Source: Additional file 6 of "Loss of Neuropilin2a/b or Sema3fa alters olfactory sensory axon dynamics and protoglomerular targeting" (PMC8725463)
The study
Olfactory sensory neurons (OSNs) send axons from the olfactory epithelium to early targets in the olfactory bulb called protoglomeruli. Two OSN classes, OMP-expressing and TRPC2-expressing, normally innervate different protoglomeruli. The authors use mutants and live imaging to test whether the receptors nrp2a and nrp2b and the secreted semaphorin sema3fa take part in axon targeting.

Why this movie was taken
It shows one olfactory hemisphere of a living, anaesthetised sema3fa−/− larva (premature stop codon, likely null), to compare with a sema3fa+/− hemisphere filmed the same way. Green is TRPC2:Venus (TRPC2-class OSNs and their axons); magenta is OMP:RFP (OMP-class OSNs and their axons). Single panel, spinning-disk confocal, maximum projection of a z-stack with 1 µm steps. It starts at 32 hours post fertilization, with a frame every 10 min from 0 to 680 min (printed clock). Scale bar 20 µm. Orientation is not stated for this movie, and the genotype is not printed in the frames.

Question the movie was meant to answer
How do individual TRPC2-class axons behave over time in and around the olfactory bulb when sema3fa is missing, and where do they go relative to OMP-class axons?

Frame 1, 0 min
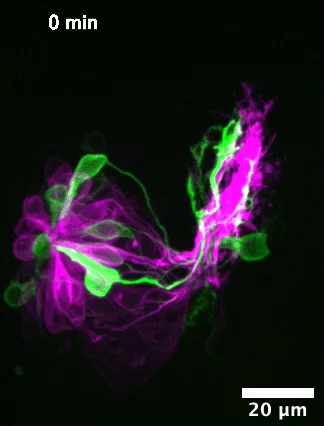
This is one side of the embryonic olfactory system. OSNs in the olfactory epithelium form a rosette, sending dendrites to a shared apical focus, where odours will be sampled, and axons from their basal ends into the olfactory bulb. There, growth cones read local cues to reach class-specific protoglomeruli, the forerunners of glomeruli; by 3 days post fertilization the two classes occupy complementary, non-overlapping sets [PMC5637265]. In other systems, secreted class 3 semaphorins act through neuropilin-plexin receptors, classically repelling axons and collapsing growth cones [PMC4209881]. Sema3fa could therefore fence axons out of some territories, and this null-like mutant tests what TRPC2-class axons do without it.

At 32 hpf, pioneer axons of both classes are already in the bulb. Many OMP-class axons converge into a nerve, turn sharply and fill a dense, elongated neuropil fringed with fine processes. Far fewer TRPC2-class cells are labelled, so single axons can be traced: one brightly labelled neuron's axon joins the nerve, while another cell's thin axon arcs alone before meeting it. Past the turn, TRPC2-class axons run along both flanks of the OMP neuropil, and several branches extend outside it on the side facing the epithelium. Overlap in this projection does not prove contact. A TRPC2:Venus-positive cell beside the nerve entry, away from the rosette, is of uncertain identity. One frame cannot show whether these branches are misrouted or exploratory.

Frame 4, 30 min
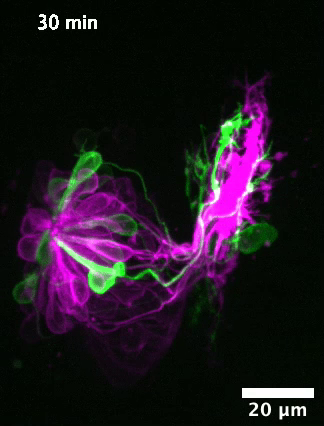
TRPC2-class axons are searching at their ends while their shafts hold their routes. Along the far flank of the OMP neuropil, one sends out a fine, hooked process roughly 10 µm long at about 10 min. By 20 min the processes from the same site point distally, and by 30 min they lie closer to the flank, so the search changes direction as well as length. On the epithelium-facing side, the outer branches rearrange from frame to frame, and the thicker terminal loosens into a ragged, spread tip with little net advance. Such turnover probably reflects actin-driven filopodia being extended and withdrawn as growth cones sample local cues, so leaving the OMP territory briefly need not mean a committed targeting error.

One TRPC2-class axon is now clearer as it crosses the base of the neuropil to its far flank, so the two flanks are fed partly through a shared trunk. Back in the rosette, one TRPC2-class soma puts out short spikes. The uncertain cell beside the nerve changes from angular to rounded, showing it is motile or deformable, but not what it is. Without the heterozygote, none of this can be assigned to sema3fa loss.

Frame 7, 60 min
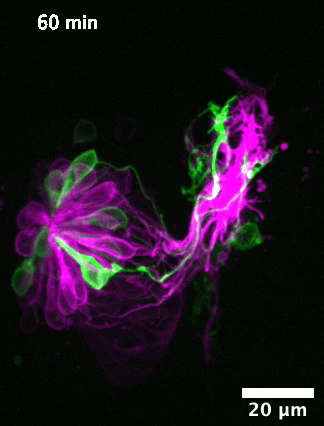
The TRPC2-class axons keep remodelling their ends along mostly stable shafts, without committing to a new target. The thick terminal on the epithelium-facing flank contracts into a compact club at 40 min, then spreads again into several fine processes by 60 min. One arcs outward and another reaches toward the distal OMP neuropil, but the terminal gains only a few micrometres. This probably reflects a growth cone alternating between consolidation and filopodial search.

The outer branches still visibly join the trunk at 50 min, but by 60 min that lower link is no longer seen. It may have been withdrawn, or become too thin or dim to detect. On the far flank, a TRPC2-class tip now projects just beyond the OMP border.

OMP-class axons explore too: the distal neuropil loosens into a mesh, and a fine process from near the nerve entry, running away from the neuropil, becomes distinct and persists. The uncertain cell briefly extends protrusions at 40 min, then rounds up.

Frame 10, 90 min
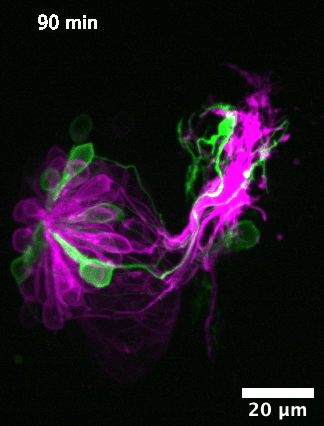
TRPC2-class axons now move from ragged tip searching to clearer branching, while their trunk routes hold. On the epithelium-facing flank, the main terminal turns its tip processes sideways by 80 min, then gathers into a swelling about 4 µm wide. At 90 min, one process arches back toward the epithelium from its tip, and a new hooked side branch leaves just below the swelling. Material is probably pooling at a paused growth cone, with actin-driven protrusions seeding branches there.

The far-flank axon extends several micrometres beyond the dense OMP neuropil by 80 min. By 90 min it has forked, with one process reaching distally and another running back along the flank. OMP-class processes lie near both TRPC2 outgrowths, so this searched territory is not exclusive to one class.

The outer branches again approach the trunk through a faint thread, making a dim link at 60 min likelier than a lost one. An OMP-class filament lengthens greatly at 80 min and shortens by 90, so reach alone does not show commitment.

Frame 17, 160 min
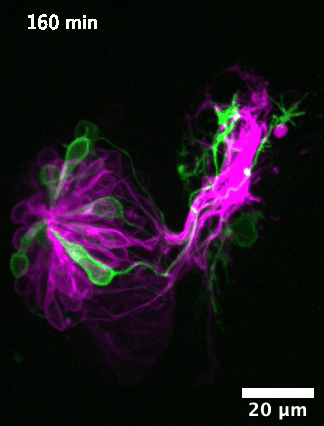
One TRPC2-class axon now makes the boldest excursion so far, then partly gives it up. The far-flank branch shoots out to about 15 µm beyond the OMP neuropil by 110 min and reaches the edge of the view by 130–150 min, so its full reach is unknown. It sprouts short side spikes there, then between 150 and 160 min draws back into a star-shaped growth cone about 6 µm outside the neuropil. Losing the leading shaft while gaining radiating filopodia suggests retraction and renewed searching in every direction. A second branch lower on this flank grows out by 110–120 min, loops back by 130 and is gone by 150–160, so exits can be reversed within an hour.

On the epithelium-facing flank, the hooked side branch is gone by 100 min. The main terminal breaks into lobes and then spreads, still anchored beside the distal OMP neuropil, while the outer branches become a fine mesh with a small bulb.

A spiky TRPC2:Venus-positive process also grows beside the OMP-class filament leaving the nerve entry. It could come from the uncertain cell or from an axon. A dim TRPC2:Venus-positive cell that lay just outside the rosette comes to overlap a brighter OSN on its rim by 140–160 min, and spiky processes sprout where the two meet. It may be a young OSN joining the epithelium, though depth is hidden.

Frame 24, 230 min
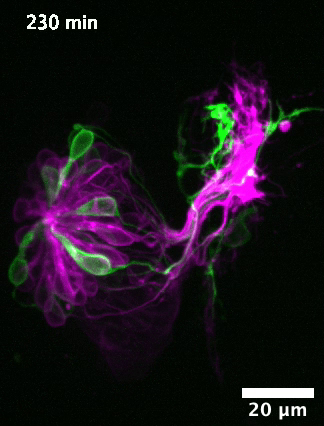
The far-flank TRPC2-class axon keeps returning to territory outside the OMP neuropil, so its earlier retraction was a pause and not an abandonment. Its star-shaped growth cone becomes a long branch that reaches the field edge by 180 min. It then forks, shortens to a small tip ringed by fine filopodia at 220 min, and sends a thin process back to the edge by 230 min, gaining at least 7 µm in ten minutes. The base stays put throughout, so probably stable microtubules hold the shaft while actin-driven protrusions are built and dismantled beyond it.

The epithelium-facing terminal bends away from the OMP neuropil at 170 min, then cycles through lobed, ragged and compact forms without moving on. Its outer branches are now clearly linked both to the trunk and to the neuropil edge, supporting a dim link at 60 min.

The OMP neuropil starts to reorganise: distal axons splay into a brush, fascicles separate near the nerve entry, and the base draws into a spiky point. The TRPC2-positive process leaving the nerve entry persists as a cleaner strand while the uncertain cell fades, weakly favouring an axonal origin.

On the rosette's rim, the dim cell now overlaps its brighter neighbour, and a second thin TRPC2-class strand runs beside that neighbour's axon from about 210 min. It could be the newcomer's axon following an established one. Faint Venus signal also starts to rise in another part of the rosette from about 180 min.

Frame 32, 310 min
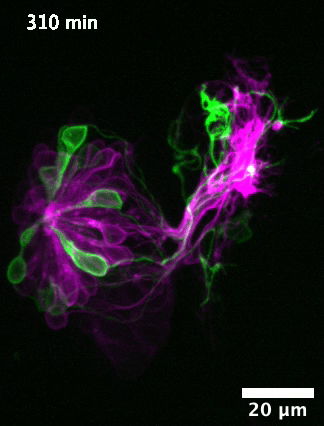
The far-flank TRPC2-class axon now explores in two directions, so one fixed base serves competing branches. It collapses to a short, spiky growth cone by 240 min, then regrows outward by 270–280 min. By 300 min a second branch curls back over the distal OMP neuropil, and by 310 min each arm spans roughly 10 µm. Branches probably compete for microtubules and adhesion, and either can be pruned, so outward growth alone still does not define a target.

The epithelium-facing terminal opens from a compact lobe into loops and sends a tip about 5 µm farther distally, still beside the OMP neuropil. The outer branches lose their clear bridge to the neuropil edge and coil up, while keeping their trunk link. The OMP neuropil is dividing into a broad, spiky knot at its base and a narrower, looser distal part, perhaps as axons sort toward separate targets, though bleaching also dims the edges.

The TRPC2-positive process near the nerve entry shortens, regrows and forks even as its OMP-class companion withdraws from about 270 min and fades, so it does not need that filament to persist.

In the rosette, the faint TRPC2:Venus signal keeps brightening steadily, probably an OSN raising reporter expression, though a depth shift is possible. From this part of the rosette a thin TRPC2-class axon becomes traceable along the outer border, reaching the nerve by about 260–280 min. It may be growing or filling with reporter.

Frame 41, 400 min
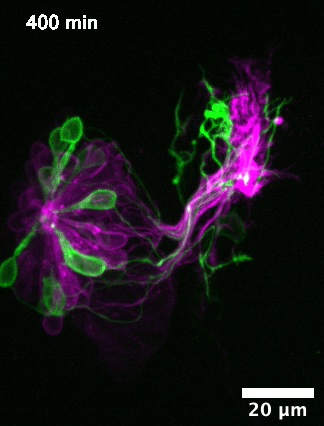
The far-flank TRPC2-class arbor now exchanges one route for another by turning back on itself. By 340 min the arm curling over the distal OMP neuropil has shrunk to a short remnant, while the outward arm reaches the field edge and forks. At 350 min a thin branch drops from the base of that arm, back along the flank toward the nerve, and its tip meets a process growing out from the neuropil base. A spiky swelling lies partway down this branch at 360 min and nearer the base by 370, while the outward arm shortens to a few small processes by 400. The returning strand is then about 20 µm long beside the OMP border. The growth cone has probably travelled back down the flank, perhaps guided by OMP-class axons or by the process it met.

The neuropil base also sends out short TRPC2 processes of its own at 320 and 340–350 min. The epithelium-facing terminal opens into a lacy arbor without leaving its place, then sends a thin process distally. The outer branches straighten distally, and the process near the nerve entry regrows sideways.

In the rosette, one TRPC2-class OSN brightens gradually, probably through rising reporter expression. A bright soma separates from its neighbour between 380 and 400 min, too suddenly for new expression, so it was probably hidden by overlap.

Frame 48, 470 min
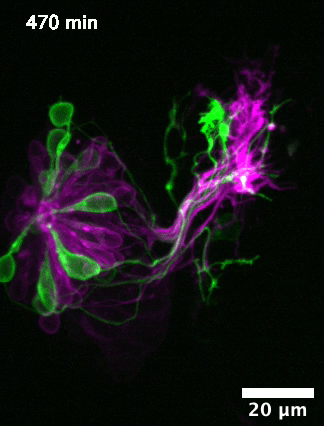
A new TRPC2-class process now searches from the base of the OMP neuropil, while the far-flank strand beside the OMP border persists. The new process appears by 420 min, hooks by 440 and reaches roughly 10 µm with a beaded tip by 460, then is shorter and straighter at 470. Another TRPC2 process shoots out sideways from the same base at about 440 min and also shortens. The base probably remains a branching site whose actin-driven outgrowths seldom stabilise.

The epithelium-facing terminal loses its distal process and, from 450 min, builds a second swelling beside the OMP neuropil. Its separate shaft suggests a second branch or axon arriving there. The outer branches form an open loop, and the process near the nerve entry lengthens sideways until 450 min, then shortens as its lower arm forks.

In the rosette, the two TRPC2-class somata overlap again before separating, supporting the earlier overlap reading. The brightening OSN becomes slender, with a clearer dendrite.

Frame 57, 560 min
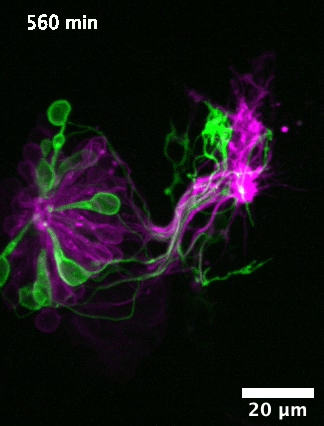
TRPC2-class axons now consolidate beside the OMP neuropil while still exploring at its edges. On the epithelium-facing flank, the two swellings merge between about 480 and 500 min, and by 560 min they form one dense, lacy arbor still fed by separate shafts. This suggests that branches or axons are converging on a shared site, possibly a nascent protoglomerulus, though one side branch still loops back toward the OMP border.

The far-flank axon withdraws its outward tip, leaving a beaded hairpin: its shaft runs up the OMP border, turns at the old branch point and returns toward the base. At the neuropil base, the TRPC2 process hooks at 480 min and is lost by 500. Others replace it, a short one at 510, an arched one curving back toward the nerve at 530–550 and a straight one at 560. The basal OMP knot stays bright and spiky as the OMP neuropil beyond it thins into a mesh, so the OMP territory is now clearly in two parts.

The process near the nerve entry loses its lower fork, while its side arm extends, shortens until 540 min and regrows. Its curved link toward the nerve is clearer, strengthening an axonal origin.

In the rosette, one elongated TRPC2-class soma apparently shifts toward the apical focus by 530 min, though overlapping cells complicate this reading.

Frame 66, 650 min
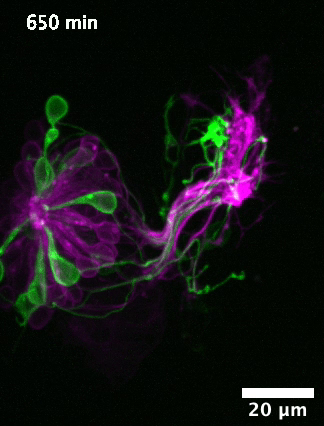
The main TRPC2-class terminal on the epithelium-facing flank now holds its site while renewing its search from there. Its lacy arbor loops at its distal end at 590 min and tightens into a bright core by 620–640. It then sends processes several micrometres back toward the epithelium, and one overlaps the outer branches at 640 min but no longer reaches them at 650. The anchored core fits retained adhesion, with actin-driven filopodia probably testing its surroundings. The outer branches stretch into a slender, beaded strand, so they too are still remodelling.

At the OMP neuropil base, the TRPC2 process hooks, spreads into a ragged growth cone at 590 min, shrinks to a small spiky tip by 600 and is gone by 620. Two other processes then leave the far flank in turn, each roughly 8–10 µm long: one straight outward at 620 min, the next from closer to the nerve at 630. Each is gone in the following frame. These brief exits support repeated pruning. The far-flank hook persists.

The process near the nerve entry shortens, regrows by 620 min and shortens again to a blunt tip. In the rosette, one TRPC2-class soma becomes angular and puts out a short outward process.

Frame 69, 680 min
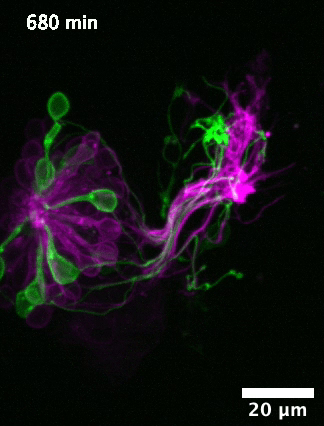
TRPC2-class axons end the movie still exploring, with long processes built and withdrawn from anchored arbors within single 10-minute intervals. The main terminal loosens from its bright core by 660–670 min, separating into lobes and reaching toward the outer branches, then gathers again at 680. A new thin process then arches distally beside the OMP neuropil, probably a filopodium-like extension from this terminal.

On the far flank, the hook sends a process almost 10 µm distally at 670 min and loses it by 680, while the hairpin shaft beneath it stays. OMP-class filaments lengthen to about 12 µm from the neuropil base, while the process near the nerve entry nearly holds its shape. In the rosette, the angular soma rounds up again.

Over 680 min, TRPC2-class axons repeatedly leave the OMP neuropil yet keep arbors on both flanks. Whether sema3fa loss increases these excursions requires the heterozygote comparison.

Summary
OSNs in the rosette send dendrites to a shared apical focus and axons through a sharply bent nerve into the olfactory bulb. Fairly stable shafts deliver the axons, while their growth cones keep sampling local cues, probably through actin turnover. From 0 min, TRPC2-class axons ran along both flanks of a dense OMP-class neuropil. By 90 min they were branching at their tips. The far-flank axon repeatedly left the OMP neuropil (about 15 µm by 110 min, then to the edge of the view; two exploring arms at 310 min). From 350 min a branch turned back down the flank, and after the outward arms were withdrawn a small hairpin arbor remained beside the OMP border. The epithelium-facing terminal opened, collapsed and reopened beside the neuropil. A second swelling formed from 450 min and merged with it by about 500 min, leaving a denser arbor that still sent out processes at 680 min. Outer branches on the epithelium side were remodelled but never lost. Meanwhile the OMP neuropil changed from one dense rod into a spiky basal knot and a looser distal mesh, from about 230 min and clearly by 560. In the rosette, at least one TRPC2-class OSN brightened from about 180 min, and new TRPC2 strands became traceable toward the nerve.

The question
The movie answers partly. Without sema3fa, TRPC2-class axons still enter the bulb and keep arbors on both flanks of the OMP neuropil, mostly beside its dense core (0, 310, 680 min). Their tips extend, fork and retract within 10 to 60 minutes, often outside OMP territory (90, 110–160, 310 min). Compared with the heterozygote movie, several features are shared: an epithelium-facing terminal beside the OMP neuropil, outer branches on that side, an OMP knot at the base, and brief TRPC2 outgrowths from the far side of the base (about 280–540 min there). The distinctive feature here is the far-flank axon that keeps exploring past the distal OMP neuropil; the heterozygote shows no lasting counterpart. Yet a nrp2a+/− larva also has far-flank TRPC2 axons with side branches, and the wild-type bulb at 72 hpf has TRPC2 axons on both sides of the OMP territory. A far-flank position alone is therefore not an error. With one hemisphere per genotype, different numbers of labelled cells, hidden depth and no protoglomerular marker, the movie cannot show that sema3fa loss causes the longer exploration.

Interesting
1. A TRPC2-positive process leaves near the nerve entry beside an OMP-class filament, then outlasts it (about 160–680 min). OMP axons might open a route that TRPC2 axons no longer need. The wild-type 72 hpf bulb has TRPC2 axons beyond the base on a similar side, so this could be an early normal projection. The process is clear and its link to the nerve makes an axonal origin likely, but dependence on OMP axons is a guess. Photoconverting single OSNs and ablating the filament early would test both.

2. The merged arbor is fed by separate shafts (from about 500 min), hinting that TRPC2 axons attract or adhere to one another. I am moderately sure of the convergence, but the shafts could be branches of one axon. Multicolour single-cell labelling, then ablating one contributor, would tell.

3. New TRPC2 strands appear to follow existing ones. A dim cell outside the rosette comes to overlap a bright OSN by about 160 min, and a second strand runs beside that OSN's axon from about 210. A looping TRPC2 axon becomes traceable at 220–280 min near a route OMP-class axons already used. Later axons may follow earlier ones. I am unsure, because rising reporter expression could reveal an old axon. Birthdating OSNs and removing the OMP pioneers would test this.

